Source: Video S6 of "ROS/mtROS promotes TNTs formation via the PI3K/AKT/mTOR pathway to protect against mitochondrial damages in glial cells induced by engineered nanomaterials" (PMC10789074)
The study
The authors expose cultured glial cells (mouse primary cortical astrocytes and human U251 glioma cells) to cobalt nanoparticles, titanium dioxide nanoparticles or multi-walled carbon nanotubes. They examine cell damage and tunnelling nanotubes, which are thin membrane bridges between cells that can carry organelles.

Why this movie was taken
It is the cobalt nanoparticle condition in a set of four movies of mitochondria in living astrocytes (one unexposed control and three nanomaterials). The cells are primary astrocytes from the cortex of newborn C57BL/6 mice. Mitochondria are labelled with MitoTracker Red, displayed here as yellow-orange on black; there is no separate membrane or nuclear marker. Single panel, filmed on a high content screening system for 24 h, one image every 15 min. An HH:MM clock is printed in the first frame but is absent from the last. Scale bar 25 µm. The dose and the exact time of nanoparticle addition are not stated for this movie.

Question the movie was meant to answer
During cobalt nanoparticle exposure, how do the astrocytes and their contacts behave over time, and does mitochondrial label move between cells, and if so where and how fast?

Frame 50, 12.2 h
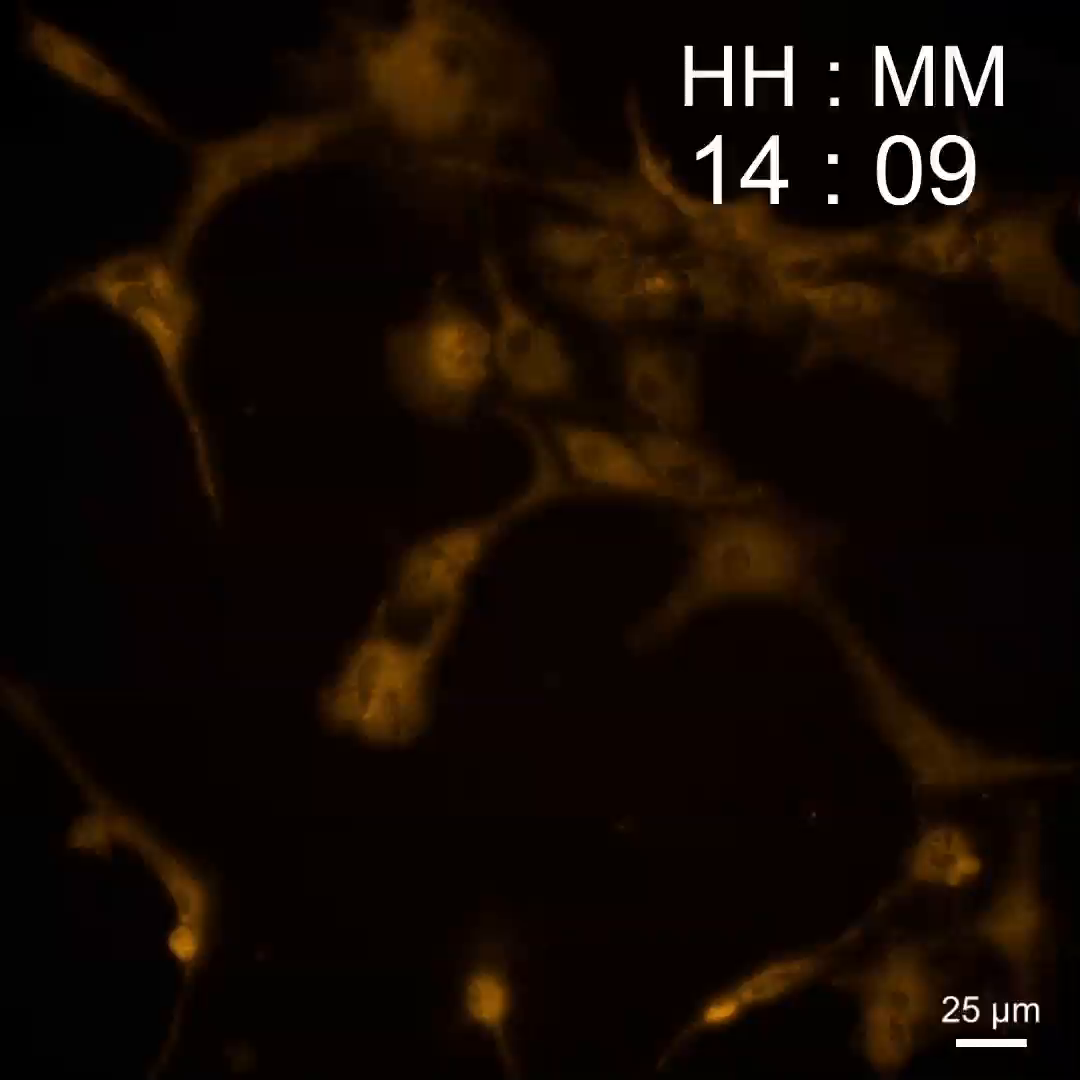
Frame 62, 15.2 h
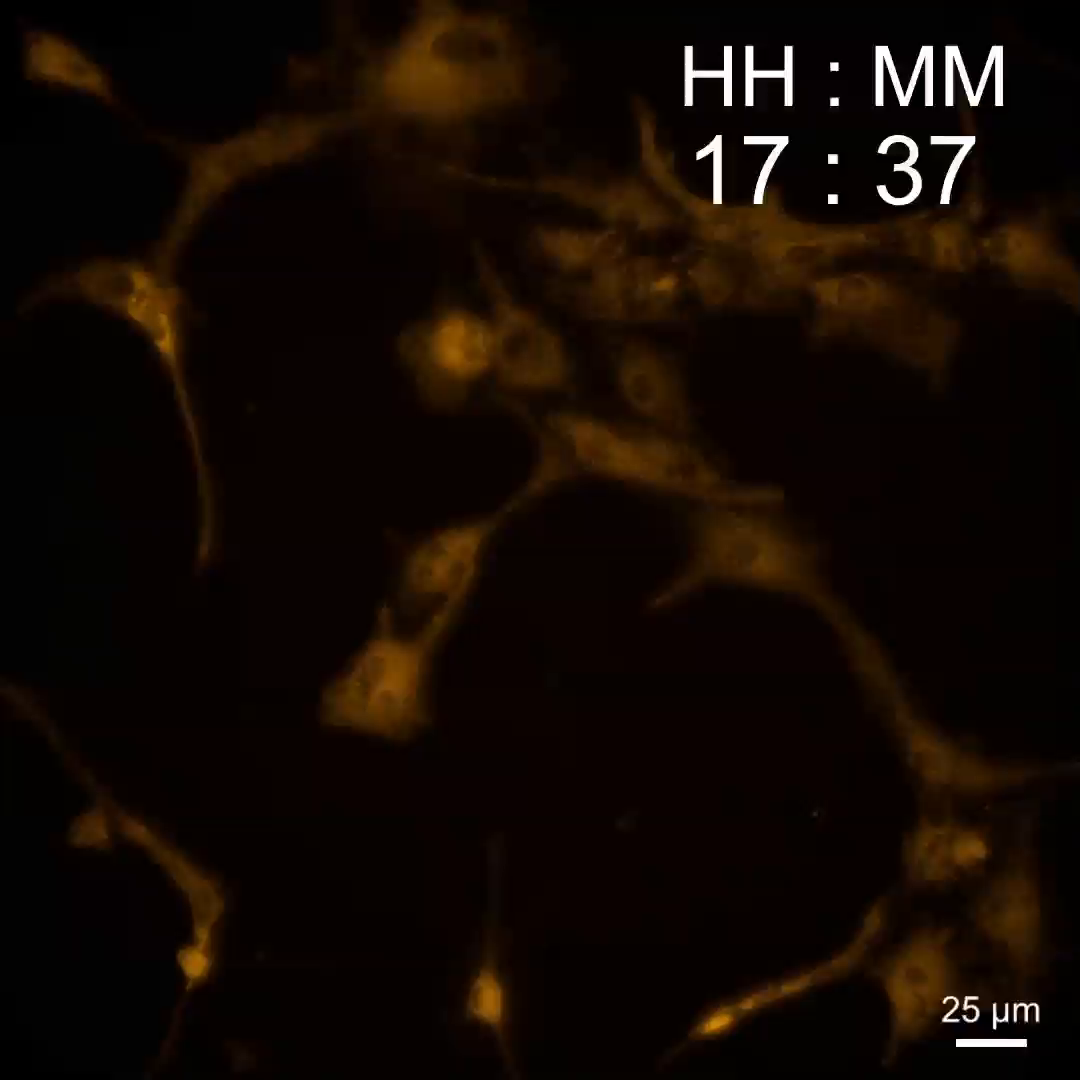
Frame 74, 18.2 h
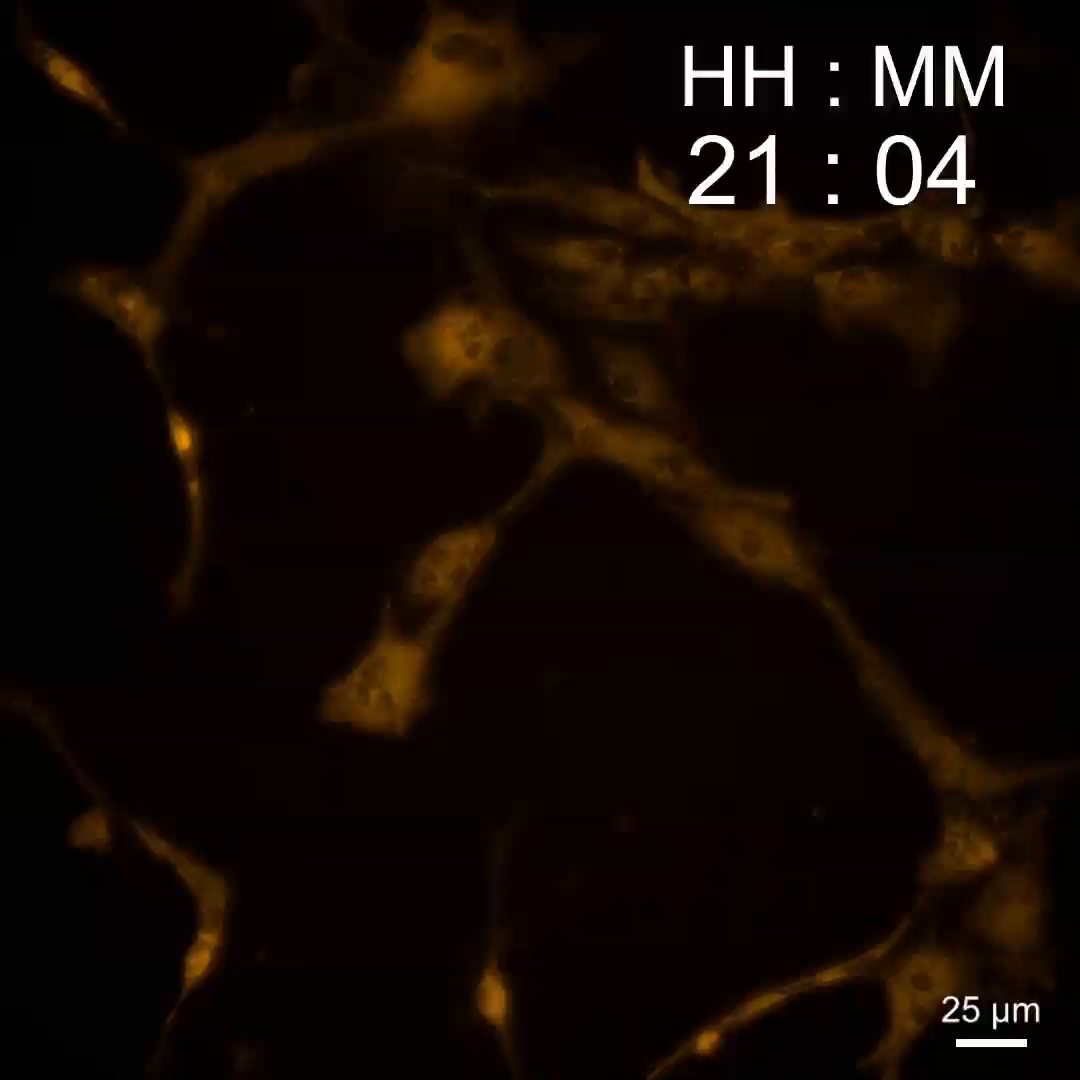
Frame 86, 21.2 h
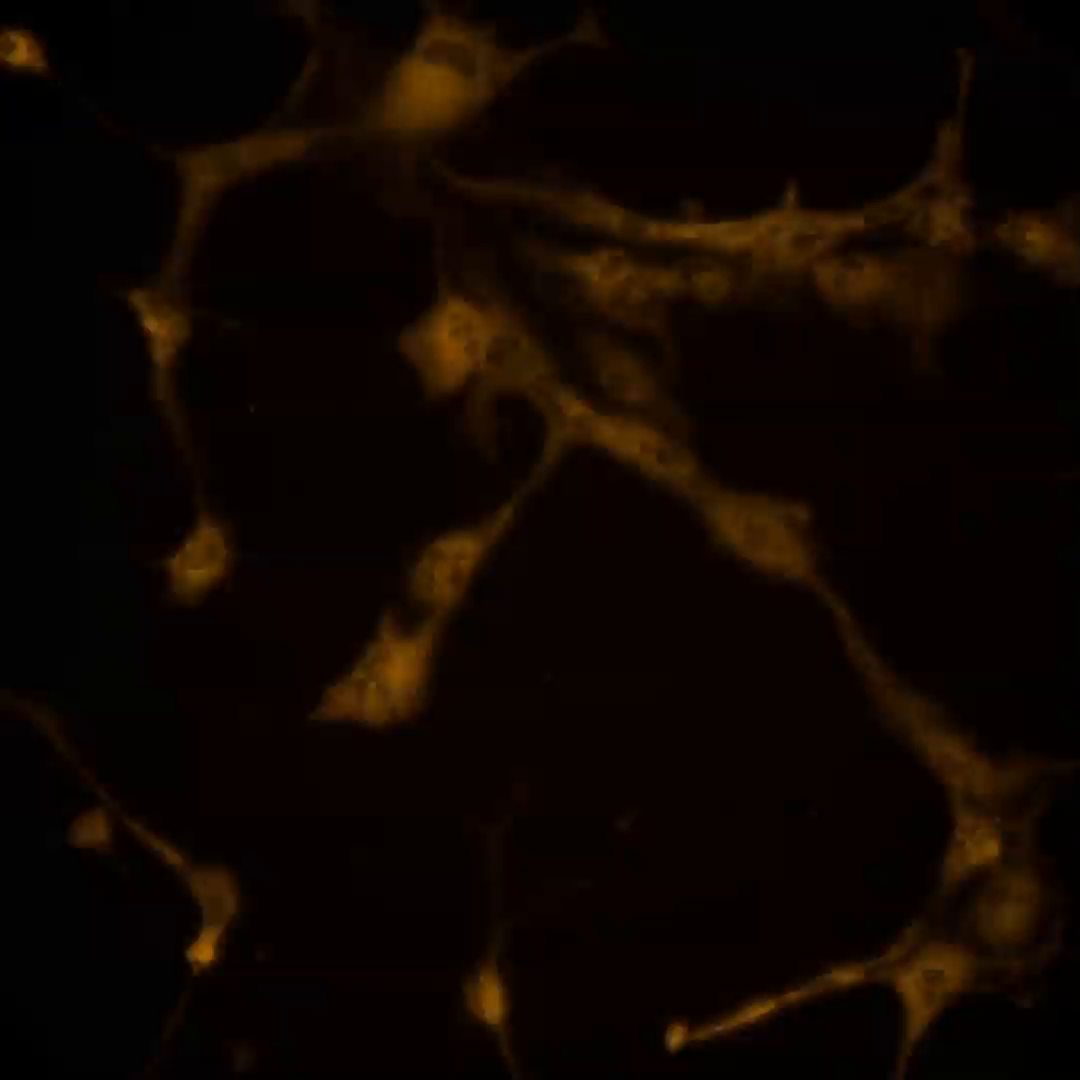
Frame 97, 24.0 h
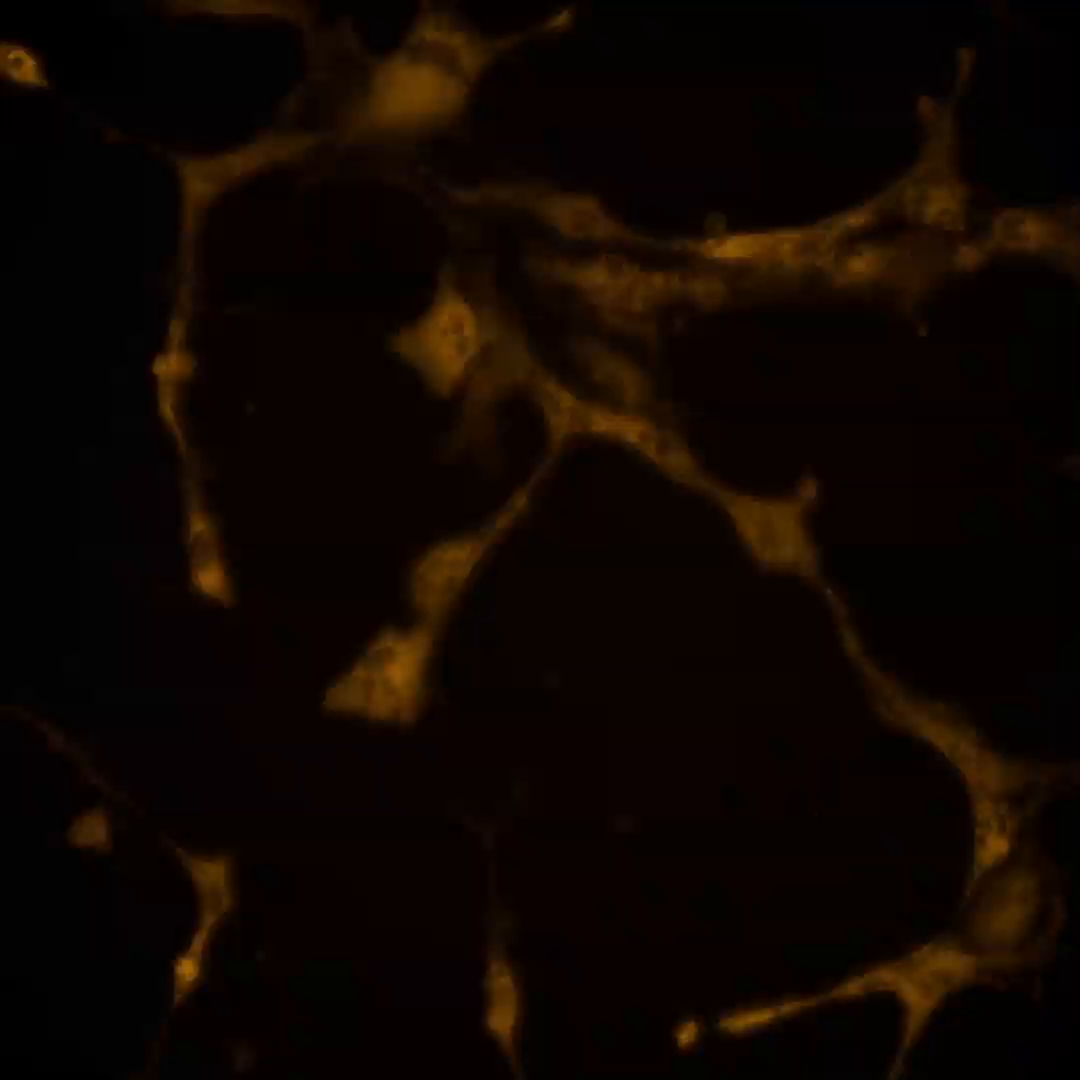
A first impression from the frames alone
A compact nucleus-bearing unit leaves a multi-nucleus-like body, glides down a preformed tail, stalls, opens into a small cell, then elongates again. Seen: the label stretches out of the body near 15.8 h. It travels as a bright packet through 17.0-19.0 h, stalls near the tail tip at about 19.8-20.5 h, and broadens around a dark centre by 21.2 h. It stays joined to the original body by a thin strand. Established: slender migrating cells can move the nucleus in jumps through a leading process, and multinucleate cells can split by traction without mitosis (cytofission). Inference: this is either saltatory nucleokinesis of an overlapping cell, or one multinucleate cell pulling itself into two. The second would be an unexpected way to share mitochondria, and could be mistaken for nanotube cargo transfer.

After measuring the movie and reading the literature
A small cell slides out along its tail
In one event, a bright packet of mitochondria that glides down a thin cell tail is probably the body of a small cell, nucleus included, leaving a neighbour it lay against, but no nuclear dye was used to prove it.

The decisive tests are missing: this movie has no nuclear dye and no label that marks one cell and not its neighbour. What follows rests on one event.

The motion itself is real. A body at upper left grows a free-ending tail from about frame 33. From frame 63 a bright unit, two caps around a dark gap, leaves the body. It covers 77 µm between frames 67 and 80, at a mean 0.34-0.40 µm/min depending on which time base is right, then slows near the tail tip. It rounds up with a dark centre and later elongates. Debris is steady and no repeated frame falls in the glide.

Video S2 turns out to be the same field in the DiD channel. The caps and gap appear there too, so the packet holds membrane vesicles as well as mitochondria around an unlabelled core. In frames 1-3 both channels show a compact bright cell with its own dark oval against a dimmer cell with another. DiD later shows a loaded zone that stays and a sparser zone from which the unit leaves. I therefore favour two overlapping cells, one migrating away, at about 70%.

Several measurements go against that. Mitochondrial and DiD intensities are only weakly opposed early and positively correlated from frame 20, and the departed unit is also DiD-bright. DiD is saturated and vesicular. The nucleus could not be followed through frames 46-60. One multinucleate cell pulling itself in two keeps about 18%.

Two parts of the first reading need narrowing. The strand fades to near background at frames 76-80 and returns while the body extends a process, so continuous joining is not established. Jumps are not resolved at this sampling.

One other cell in this field also leaves its neighbour, drawing out a thread. No comparable glide was seen in sampled frames of 0 of 3 other mitochondrial movies. That is too little to say anything about cobalt; cause and mechanism are untested.

The paper describes cells moving apart and gives 0.50 µm/min for mitochondrial transfer here. Its boxed example is another bridge, and nothing shows that this packet was counted. The speeds are of the same order, so a nuclear marker would be a sensible check. The nearest paper I opened describes nuclear translocation in migrating cortical neurons; what is left is one likely example in a glial culture.

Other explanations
A. One multinucleate cell splitting by traction (cytofission), about 18%. For: several dark ovals in one outline, positive mito/DiD correlation from f20, a thinning strand, two bodies at the end. Against: nested outlines at f1-3, lasting DiD border. Not excluded: no marker decides.
B. Contents shifting within one cell with no nucleus, about 7%. For: a strand is visible again later; nothing stains DNA. Against: caps round a dark gap, then a small cell-like body with a dark centre, in both channels.
C. Mitochondrial transfer through a nanotube, about 2%. Against: free-ending tail with no visible receiver; packet about 20 µm long with a nucleus-like gap.
D. Late separation of mitotic sisters, about 2%. Against: no rounding or division in the frames viewed; two ovals at f3-6. Division before filming cannot be ruled out.
E. Drift, focus, splice or display artefact, under 1%. Debris is steady, no repeat in the glide, seen in a second channel.
Cell type is untested: astrocyte or a small motile glial contaminant. Stated purity is over 95% GFAP-positive.

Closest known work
Nearest opened: PMC2440755 (passages). Same: a cell body advances along a process. Differs: cortical neurons on fibres, 2-5 min sampling, average 47-53 µm/h with slower cells 6-26; here one cell of unproven type in a glial culture, about 20-24 µm/h, jumps unresolved.
PMC10789074 (source, opened): cell dislodgment with tethers; does not describe this event.
Abstract only: PMC7490296, leading-process extension then cell-body translocation in neurons; PMC2645504, a model of locomotion and cytofission (rival A); PMC13237313, cell dislodgement as a nanotube formation mode.
Left as new: only this example in a movie presented as mitochondrial transfer. No retrieved title or abstract describes such a confusion, in a small search of open papers.

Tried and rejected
Brightest-pixel mito tracking jumped between caps; replaced by DiD components for f67-80. Mito/DiD anticorrelation as a two-cell test came out weak, then reversed; it counts against my reading. DiD intensity as a cell identity label after departure: unusable because of saturation, and the unit is also bright. S8 wedge on a tether stays in place, not a repeat. Lower-right bead chain in this movie, whose small tip piece parts by f98, lacks a visible dark centre, not counted. First script failed on an import.

